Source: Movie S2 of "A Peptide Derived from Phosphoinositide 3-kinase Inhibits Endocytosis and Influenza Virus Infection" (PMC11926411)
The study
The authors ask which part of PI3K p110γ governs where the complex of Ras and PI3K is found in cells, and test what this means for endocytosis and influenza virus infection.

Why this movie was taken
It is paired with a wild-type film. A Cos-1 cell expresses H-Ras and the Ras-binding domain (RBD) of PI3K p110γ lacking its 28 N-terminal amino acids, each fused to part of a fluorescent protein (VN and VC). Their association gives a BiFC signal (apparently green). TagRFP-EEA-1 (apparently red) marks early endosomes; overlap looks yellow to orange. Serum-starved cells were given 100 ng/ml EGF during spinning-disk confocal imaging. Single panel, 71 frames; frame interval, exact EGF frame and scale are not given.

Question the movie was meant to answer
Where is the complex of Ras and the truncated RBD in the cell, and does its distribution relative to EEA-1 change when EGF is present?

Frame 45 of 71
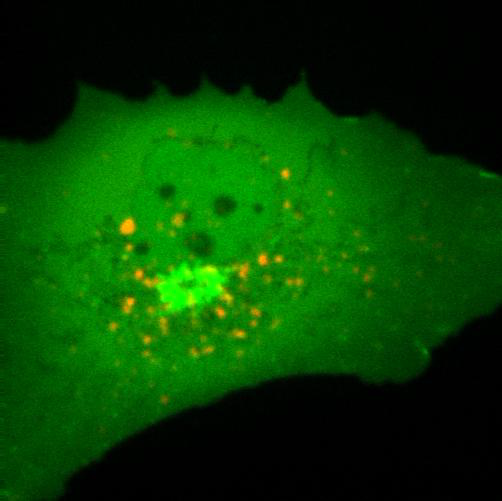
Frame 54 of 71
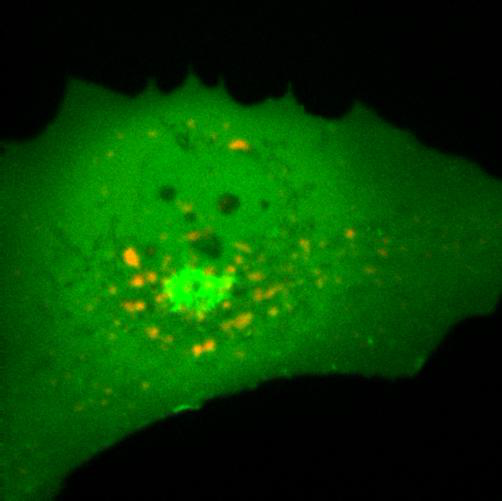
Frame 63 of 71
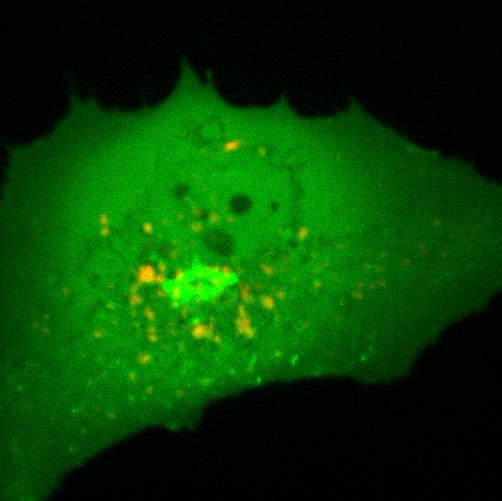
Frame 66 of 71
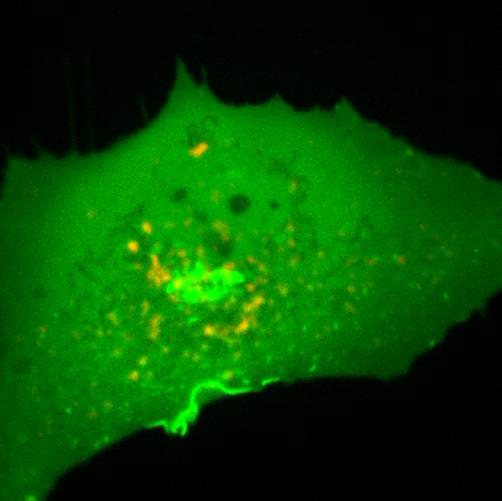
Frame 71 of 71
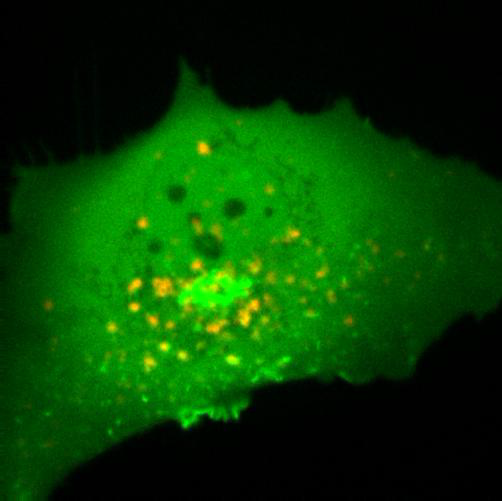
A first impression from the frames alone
Complex content of endosomes is graded toward the ruffle. Seen: in the last frames endosomes nearest the concave ruffle have the strongest mixed signal and coincide with bright complex spots, while bodies on the nuclear flank and at the nuclear rim remain mainly EEA-1. Concave-margin ruffling begins before this, at about frames 54-57. Inference: position and order fit local delivery of H-Ras-bearing membrane into endosomes, so truncation may delay or reduce this route instead of abolishing it. Lower EEA-1 content, different depth, or coincidence with abundant complex dots could create the gradient.

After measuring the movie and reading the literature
Endosomes nearer a ruffling edge carry more Ras–PI3K
In the one cell filmed with shortened PI3K, early endosomes nearer one edge carry more Ras–PI3K signal than distant ones, but a milder form of this is there before EGF; what is new late is a brighter minority of endosomes and a build-up of small signal-bearing dots at that edge.

What fails comes first. The gradient is not a product of the late ruffle: endosomes nearer the concave margin already carry more complex in 10 of 10 frames before EGF, and for the typical endosome the near-far difference is no larger at the end (2.9 against 2.6). Relative to cytosol, the share of near endosomes rich in complex is 0.28 before EGF, drops to 0.09, and returns to 0.32. An earlier ruffle on the right side of the same cell left no measurable loading, although few endosomes lay there.

What holds is narrower. In frames 66-71 complex signal on EEA-1 bodies falls from 12.7 near the margin to 6.4 far away while EEA-1 is level. The signal sits on the endosomes, within optical resolution: using green from a few minutes away cuts it from 11.7 to 2.1. A bright minority emerges late, 38% of near bodies against 14% of far ones, from 7% and 6% in frames 11-55; the mean near-far difference rises more than in any of 70 time shifts. In this one cell, 11 of 11 late frames have near above far.

Small complex dots without EEA-1 build up at the same margin, from 0.1 to 15.2 per 10,000 pixels, with much smaller rises elsewhere. They start at frames 41-45, before visible ruffling at 56-57. This makes uptake from that margin the most likely source of the bright minority, but no vesicle was followed into an endosome, and ruffles need not be the source. Local thinning of the cell and vesicles arriving from inside are not excluded.

In the wild-type film, ruffles visibly close into ringed vacuoles that gain EEA-1, and a steeper gradient appears only after EGF. It shows what such delivery looks like; the ΔRAPEL cell shows no such vacuoles. With one cell per construct, nothing can be said about what truncation does.

The paper says the mutant complex is not retained in endosomes. Its averaged curve, from at least 20 cells, keeps some overlap but no late rise, so this cell's late event may be unusual. H-Ras in EGF-induced ruffles and macropinosomes of COS-7 cells is known, as is fusion of incoming vesicles with nearby EEA1 endosomes.

Verdict: the gradient is real but older than the ruffle; a modest late local change is real in one cell; local delivery is plausible and untested. More cells, z-stacks, a fluid tracer and frames every few seconds would decide.

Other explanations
1. Standing radial layout, with a general rise in complex on membranes (about 25%): endosomes on the lower side always carry more than those around the nucleus, and all rise. For: pre-EGF gradient, unchanged median ratio. Against: bright tail and dots rise preferentially at this margin.
2. Depth or thinning near the margin exposing surface dots (about 15%). For: no z-stack; dots at other margins also rise somewhat. Against: sharpness over the nucleus is steady (2.2-2.65) and the rise is mainly at one margin.
3. Recycling or ribbon-derived vesicles collecting at the margin (about 10%). Free dots are densest in the outer band, but direction is unknown.
4. Chance overlap, or bleed-through and compression (about 5% together): scrambled 2.1 against 11.7; leak of ruffle light confined to the edge, 3% bleed. Docking without fusion remains possible.
5. Lower EEA-1 near the ruffle: not supported, EEA-1 is level.

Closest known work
Nearest opened: PMC4179697 (review, passages): states, citing Porat-Shliom 2008, that H-Ras localizes to ruffles and forms macropinosomes in EGF-stimulated HeLa and COS-7 cells; EEA1 is recruited to macropinosomes. Left as new: only that a truncated-RBD complex shows a distance gradient with late local dots in one cell. 
PMC7194439 (opened, passages): incoming EGF/EGFR vesicles fuse with nearby EEA1 vesicles close to the plasma membrane within 5-10 min in HeLa; different cargo and time. 
PMC11926411 (source, passages and figures): total overlap, no position. 
PMC3024431 (opened, passages): Ras-PI3K in clathrin-independent uptake. 
PMC2262976 (Porat-Shliom 2008): tried, not in the open collection. Tsutsumi 2009: search did not find it; seen only as a citation.

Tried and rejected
First segmentation mis-identified the ribbon in some frames and kept edge pixels; replaced. A check returned nothing. Frame-to-frame linking of bodies was unsafe. My first report said near bodies roughly double while far ones rise less; medians do not show that, so it is narrowed to a bright minority. The claim that overlap relative to cytosol newly rises is dropped, since pre-EGF values are similar.

